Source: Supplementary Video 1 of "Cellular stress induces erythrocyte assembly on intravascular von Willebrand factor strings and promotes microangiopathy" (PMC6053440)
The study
The authors perfuse human erythrocytes (red blood cells, RBC), either unstressed or stressed beforehand, through microfluidic channels coated with von Willebrand factor (VWF) or lined with human endothelial cells, and study how the cells behave at these surfaces under flow.

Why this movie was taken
It is one of four matched movies combining unstressed or stressed erythrocytes with unstimulated or histamine-stimulated HUVECs (human umbilical vein endothelial cells). The printed label reads RBC on HUVEC, isoosmolar Ringer solution (unstressed erythrocytes), 50 µM histamine (used to stimulate VWF secretion), 1.5 dyne (shear stress, per cm²), 10 minutes of flow. The supplement describes Video 1 as unstimulated HUVECs and Video 2 as histamine-stimulated, so the numbering is uncertain; the label is followed here. Single grayscale panel, reflection interference contrast microscopy (RICM), no fluorescent marker; RICM shows cells close to the channel surface. In a related movie the authors identify ring shapes as erythrocytes. The printed clock runs from 0 to 19.524, apparently seconds. Scale bar 20 µm.

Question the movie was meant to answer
How do unstressed erythrocytes behave at the surface of histamine-treated endothelial cells under flow?

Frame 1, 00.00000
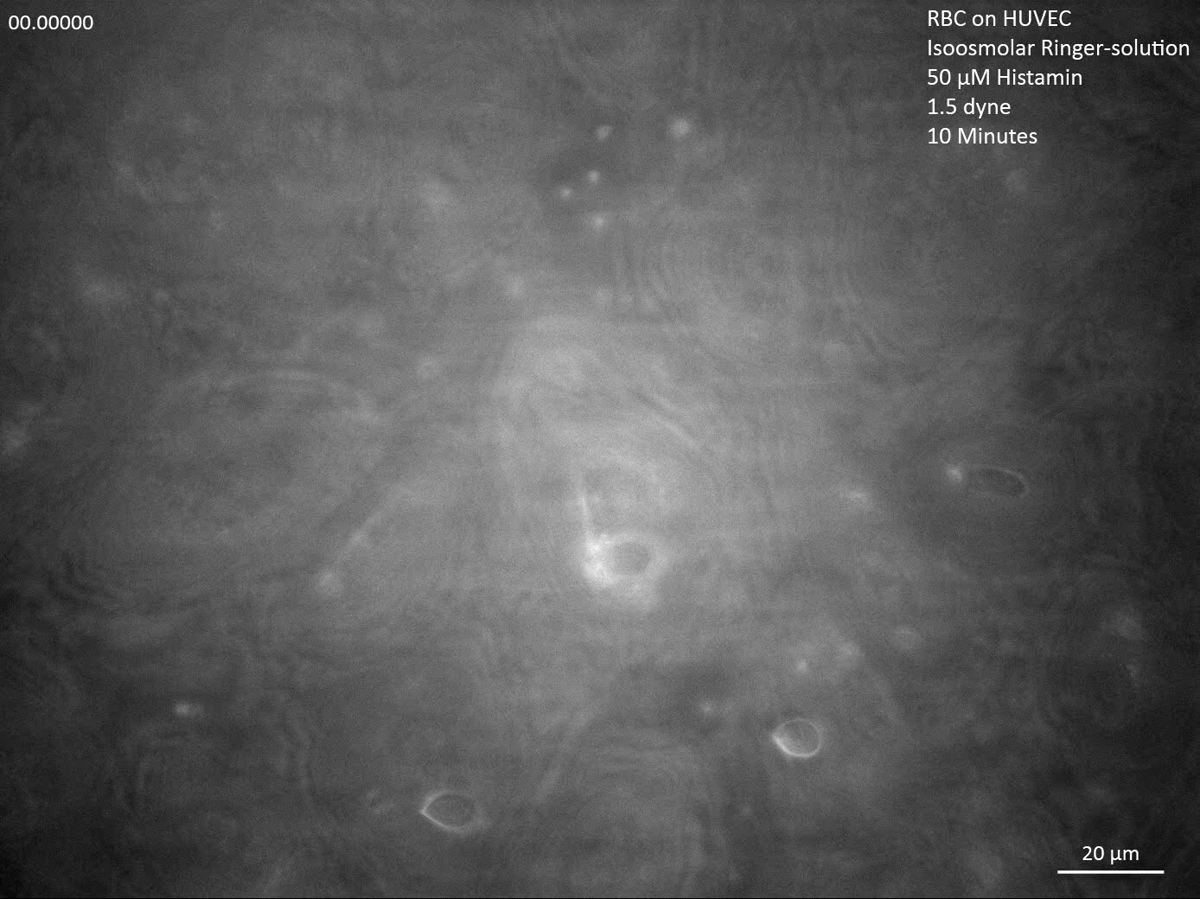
The system is a model vessel wall: a layer of endothelial cells with erythrocytes carried over it by a gentle shear of 1.5 dyne/cm². Endothelial cells store VWF in Weibel-Palade bodies. In other work, histamine raises their calcium and triggers release of VWF, which can stay anchored to the cell surface and be pulled into strings by flow. Healthy erythrocytes normally slide past endothelium, helped by their deformability and the mutual repulsion of sugar-coated, negatively charged surfaces (PMC4485165). The experiment asks whether unstressed erythrocytes nevertheless linger on a histamine-treated layer.

After the labelled 10 minutes of flow, at least two erythrocytes already lie close to the endothelium, seen as ring outlines roughly 10 µm long, while most of the layer carries none. These two lowest cells are teardrops with their points on the same side. This suggests membrane held at a small site while drag pulls the body downstream, probably left to right. VWF could be the anchor, but it is unlabelled, and other endothelial adhesion sites would look alike. Two other outlines are less certain: the central ring, with its bright surround and straight strand, and a dark, mottled oval near the right margin, about 12 by 5.5 µm, with a separate bright spot at one end. Either could be an erythrocyte or an endothelial structure. One frame cannot separate arrest from slow passage.

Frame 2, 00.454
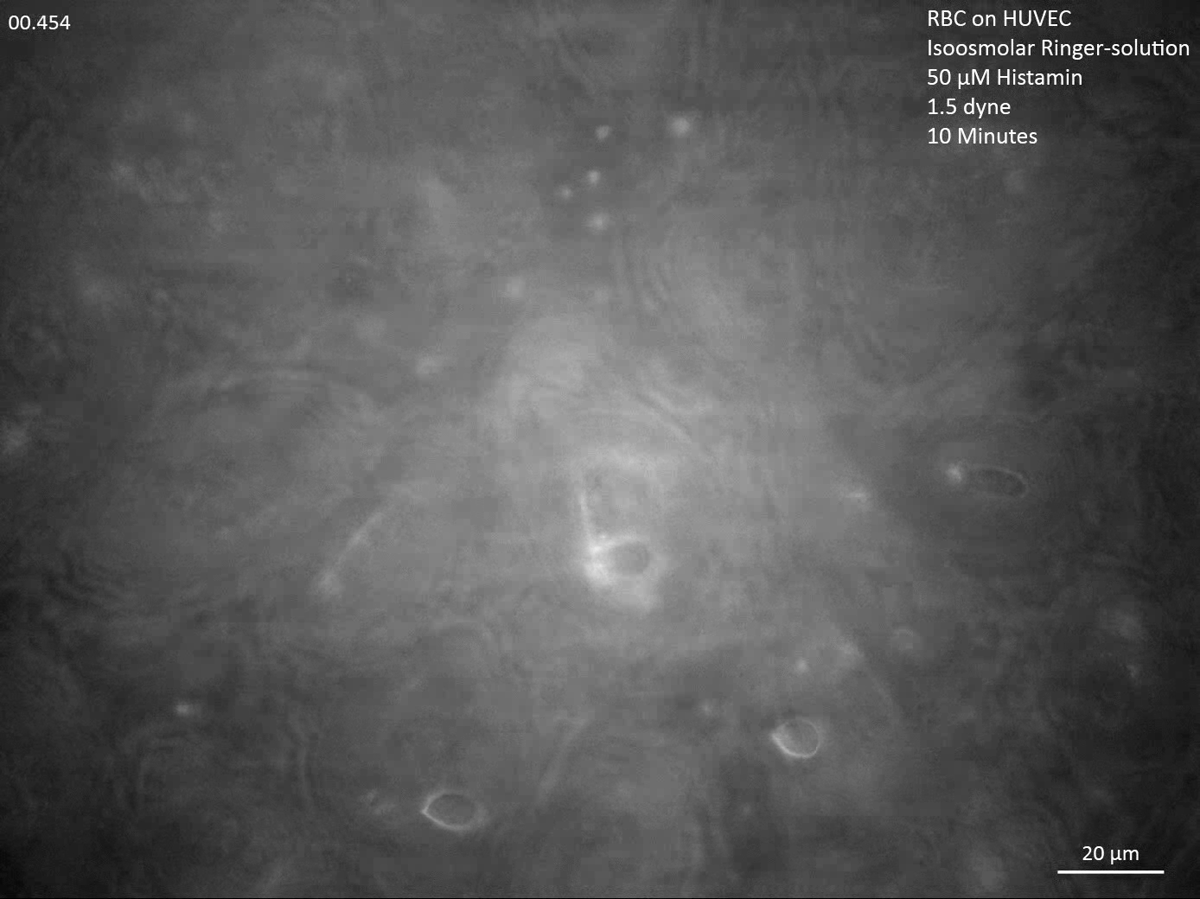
The two clear erythrocytes are held at the endothelial surface rather than drifting past. At 1.5 dyne/cm² in a watery Ringer solution, the wall shear rate should be roughly 150 to 200 per second, depending on temperature, so a free cell a few micrometres above the layer would travel about 100 µm or more in this 0.45 s. Instead, both teardrops keep their places to within about a micrometre, with the same pointed ends. This favours arrest over the slow passage left open earlier, although very slow creep is still possible.

Their steady shape and direction fit a bond at the upstream end balancing fluid drag, but do not show whether VWF forms it. The central ring with its strand and the right-hand oval with its spot also stay put, as either bound cells or endothelial structures would. The diffuse shading and fringes of the layer shift around them, perhaps because cells pass overhead out of focus, but no new erythrocyte clearly attaches.

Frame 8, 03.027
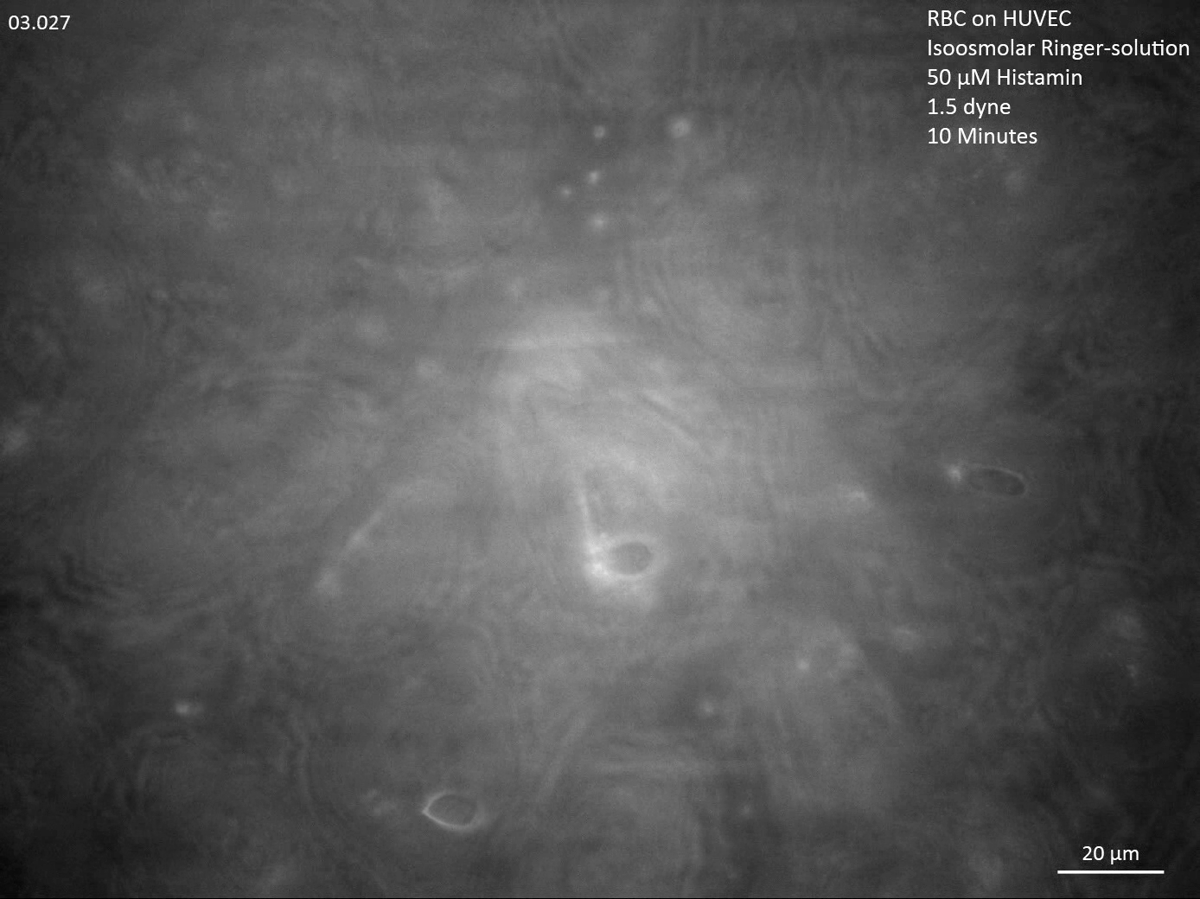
The endothelial layer loses one erythrocyte, so at least one of these attachments is reversible. The right-hand of the two lower teardrops keeps its place and shape until clock 01.362 and is gone by 01.816, with no visible creep or stretching beforehand. That abruptness suggests the last few bonds failed under steady drag. A freed cell could cover the roughly 75 µm to the downstream edge between frames, so its exit direction is unseen. It might instead have lifted beyond RICM range while still tethered, but it does not reappear by 03.027.

The other lower teardrop stays put under the same flow, probably because its contact has more or stronger bonds. Brief blurred streaks along the axis of the teardrops are probably free erythrocytes sweeping past, which supports the inferred flow axis. The central ring remains too, with a sharper oval outline that makes a bound erythrocyte somewhat more likely. The right-hand oval also stays, and says little either way. None of this identifies VWF as the anchor.

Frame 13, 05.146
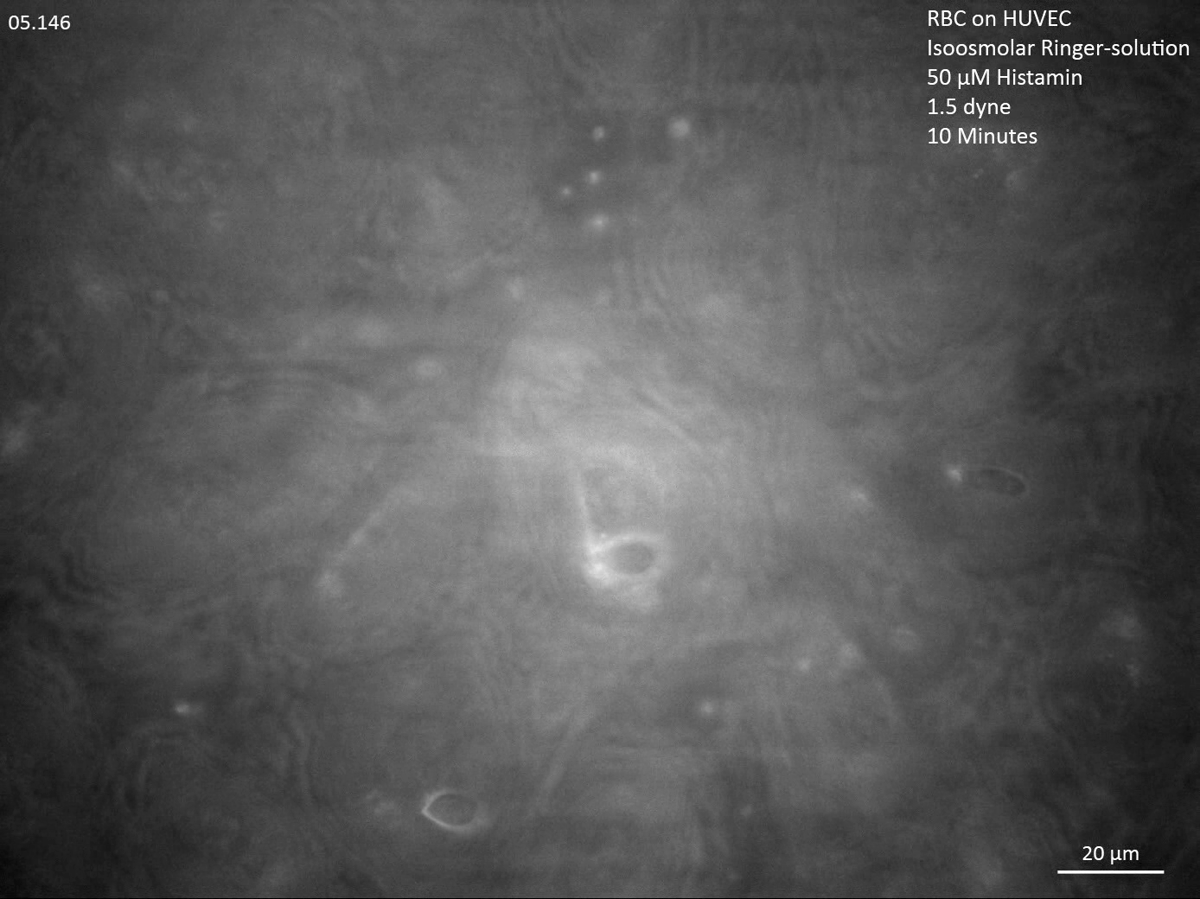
The remaining lower erythrocyte stays arrested while flow continues. It holds its position with its attached end still upstream, and no erythrocyte settles where the other one was lost. Five seconds of holding without visible creep suggests clusters of bonds that share the load or re-form, rather than one short-lived link.

The central ring now narrows toward the same upstream side, where it meets the bright patch. Like the teardrop, it wobbles by about 0.1 µm from frame to frame, as a soft body held at a small site and buffeted by flow would. Both features strengthen the case for a second bound erythrocyte. The right-hand oval wobbles by only about 0.02 µm, no more than the strand or the bright spot beside it, so it is more likely part of the endothelial surface, or else a cell held unusually firmly. Its outline fades and returns, probably from changing background interference.

The central cell's strand stays straight but runs steeply across the inferred flow axis. A VWF string anchored at one end should trail downstream, so the strand is more likely an endothelial edge or fibre, although a string fixed at both ends remains possible. A tiny bright speck beside the ring is too ambiguous to identify.

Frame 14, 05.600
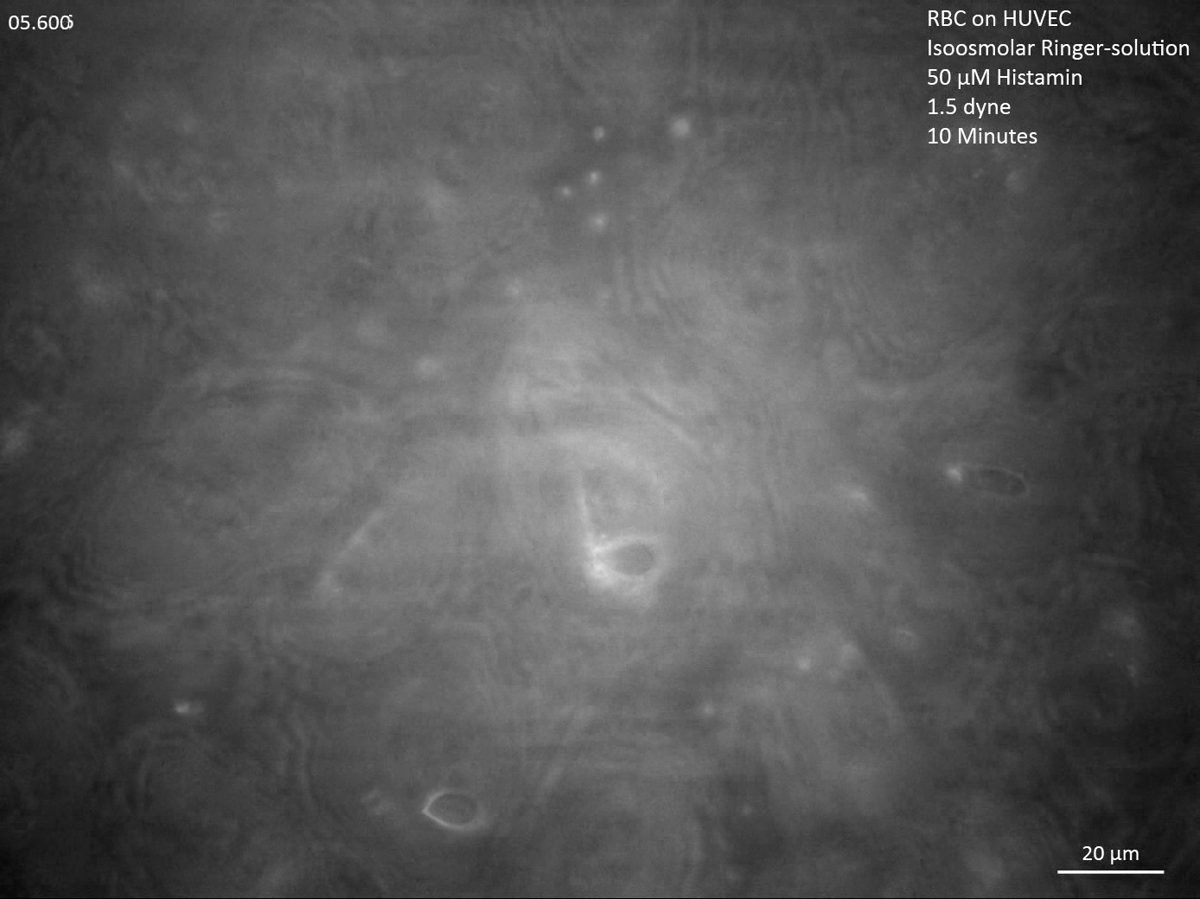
The endothelial layer neither gains nor loses an erythrocyte in this half second. The lower teardrop and the probable central cell keep their places, with their narrow ends still upstream. Drag and adhesion therefore remain in balance at both sites, and one release in 5.6 s, among so few cells, is too little to estimate how long such bonds last.

The central ring still tapers to its junction with the bright patch, so the shape seen at 05.146 was not a one-frame fluctuation, and a bound erythrocyte remains the better reading. Its strand neither swings downstream nor bends visibly, again more like a fixed endothelial edge or fibre than a loose VWF string. The right-hand oval is equally still. Only the broad shading and fringes of the layer change, probably from erythrocytes passing overhead out of focus; the endothelial cells themselves show no clear movement or retraction.

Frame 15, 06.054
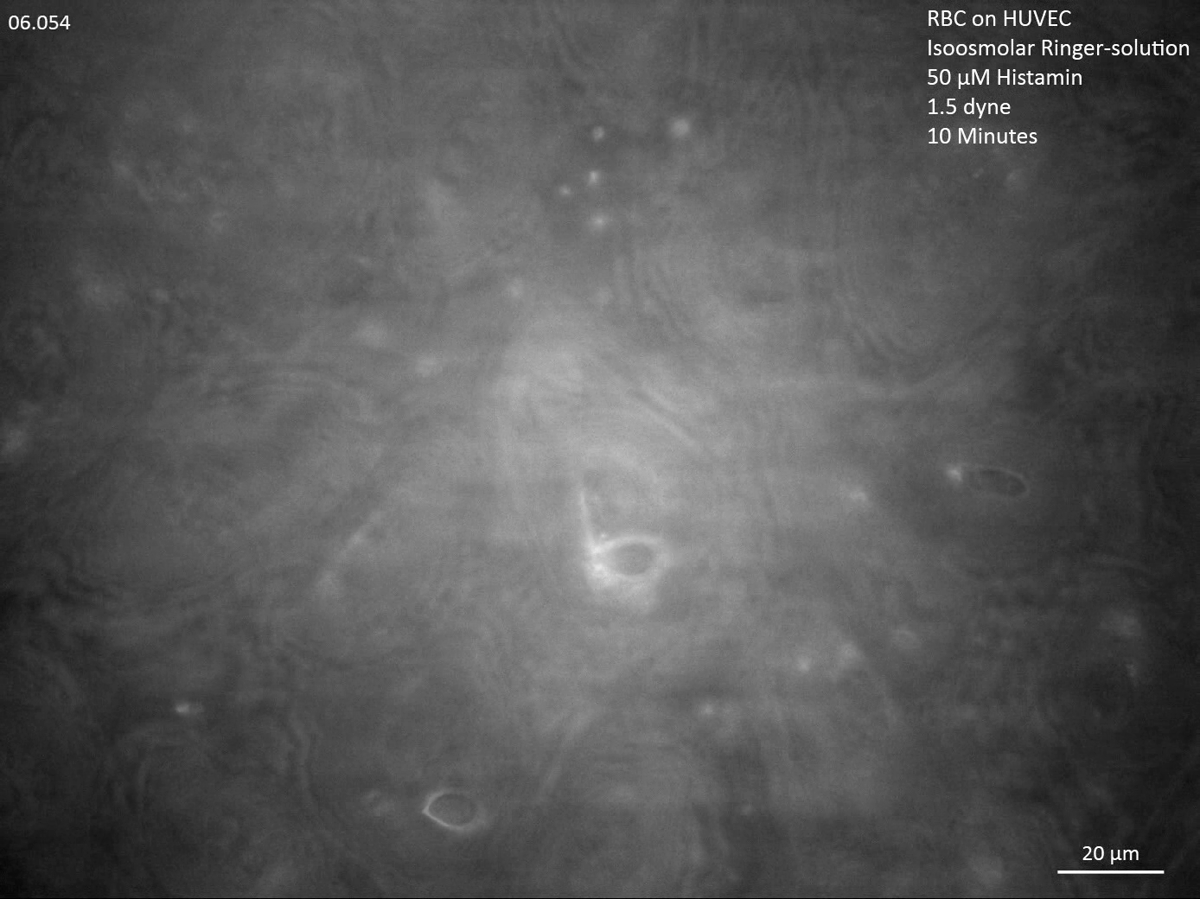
The two arrested cells stay put for another half second, so this layer still holds the probable central erythrocyte and the lower teardrop against the flow. No cell attaches or leaves, and neither creeps visibly from its upstream contact.

The central cell's downstream rim looks slightly clearer and its interior less dark, while its junction with the bright patch stays fixed. A body free to rise and fall a little around a pinned upstream end would do this, but changing background interference from cells passing overhead would too, so it should not be read as stretching or as a bond yielding. The strand keeps its angle and length, adding no support for a loose VWF string. Continued holding shows only that these contacts outlast the one that failed early on, not which molecule makes them or whether histamine is needed.

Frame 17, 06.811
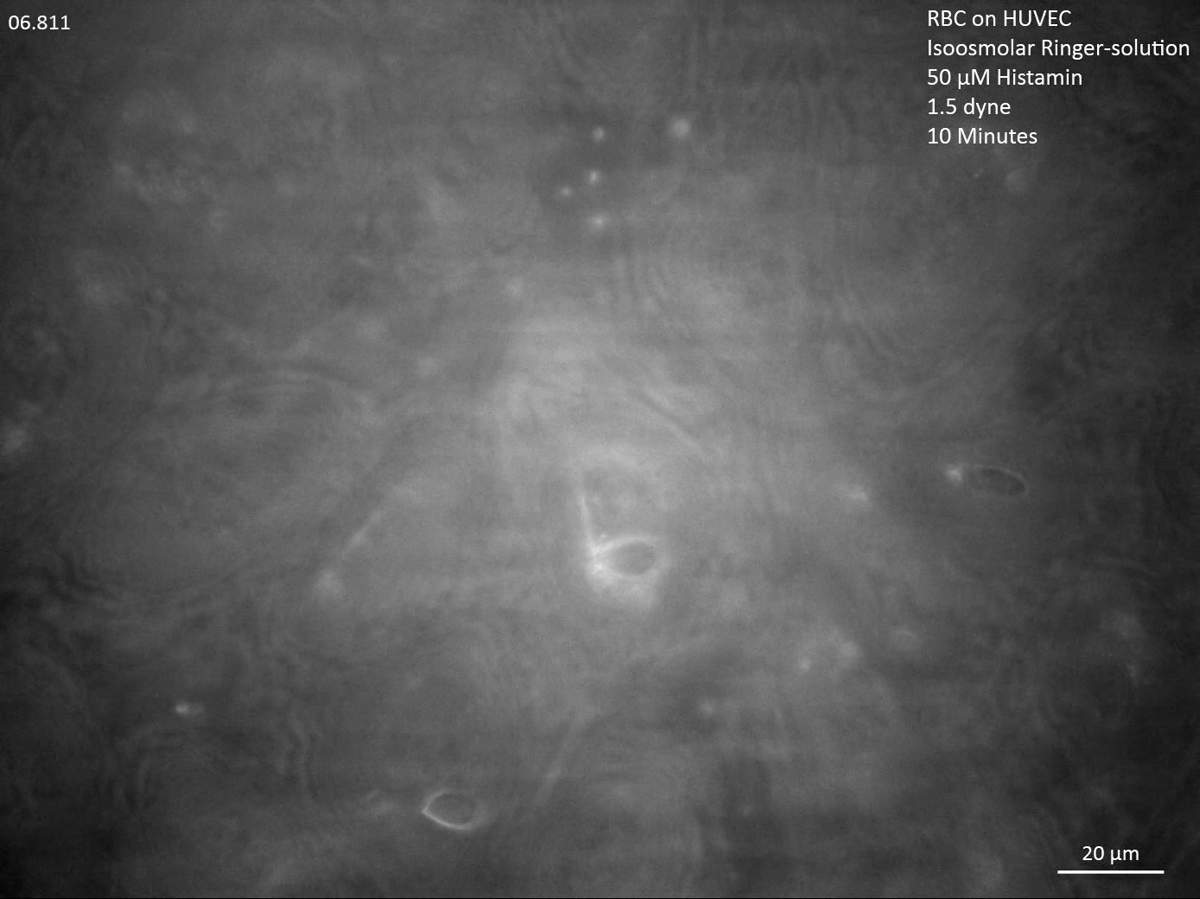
The layer holds its two arrested cells for another three quarters of a second while at least one other erythrocyte probably passes uncaptured. The lower teardrop and the probable central erythrocyte stay within about a micrometre of their places, with their attached ends still upstream. At 06.811 a faint blurred body, drawn out along the flow axis, appears upstream of the lower teardrop where none lay at 06.508, as expected of a free cell entering above the layer.

The central cell's downstream rim, slightly clearer at 06.054, is softer again, while its tapered upstream junction stays fixed. A change that reverses this quickly argues against progressive stretching or peeling. It fits either small height changes of a body pinned at one end or passing cells altering the background interference, and these frames cannot separate the two. The strand beside it still neither bends nor swings.

The bonds therefore show no sign of gradual weakening, although the earlier loss, which also came without visible warning, means that a steady appearance does not guarantee a lasting attachment.

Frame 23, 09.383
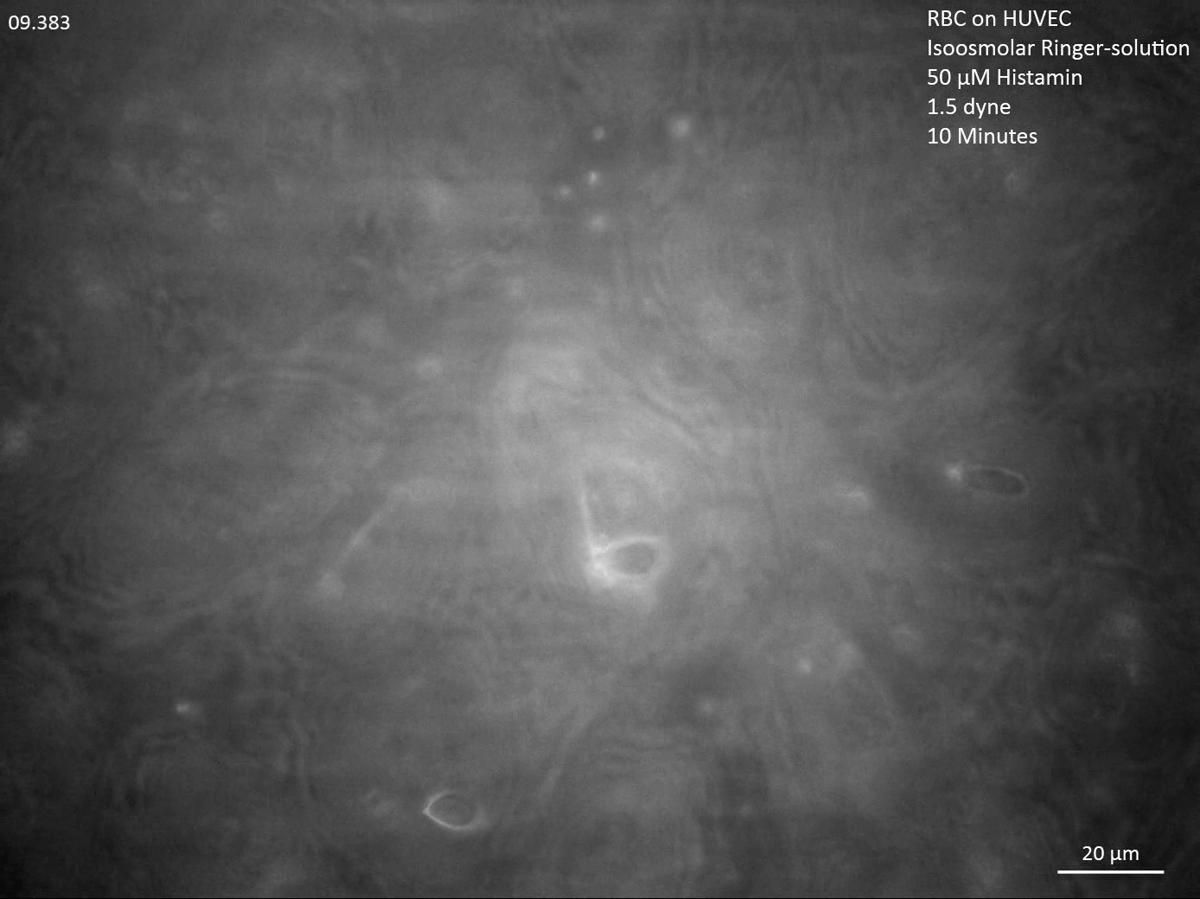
The same two erythrocytes stay arrested for another 2.6 s while others probably continue to pass without being captured. The lower teardrop and the probable central cell keep their upstream contacts, with no new arrest or loss. The blurred body seen upstream of the lower teardrop at 06.811 is probably the one near the lower right at 07.265, about 120 µm farther along. That would be roughly 270 µm/s, a reasonable speed for a free cell a few micrometres above the layer, and it fits flow from the teardrops' pointed ends toward their blunt ends. It is gone by the next frame, as is a fainter streak below the central cell at 08.929. Capture therefore seems rare compared with passage, perhaps because adhesive sites are sparse or few cells come close enough to bind.

The central cell's rim is sharper by 08.929 and 09.383, and its downstream end looks more angular, while its upstream junction and the strand stay fixed. The body may be sitting slightly closer to the endothelium or being deformed by drag, but similar changes reversed earlier, so this is not yet evidence of spreading or bond failure.

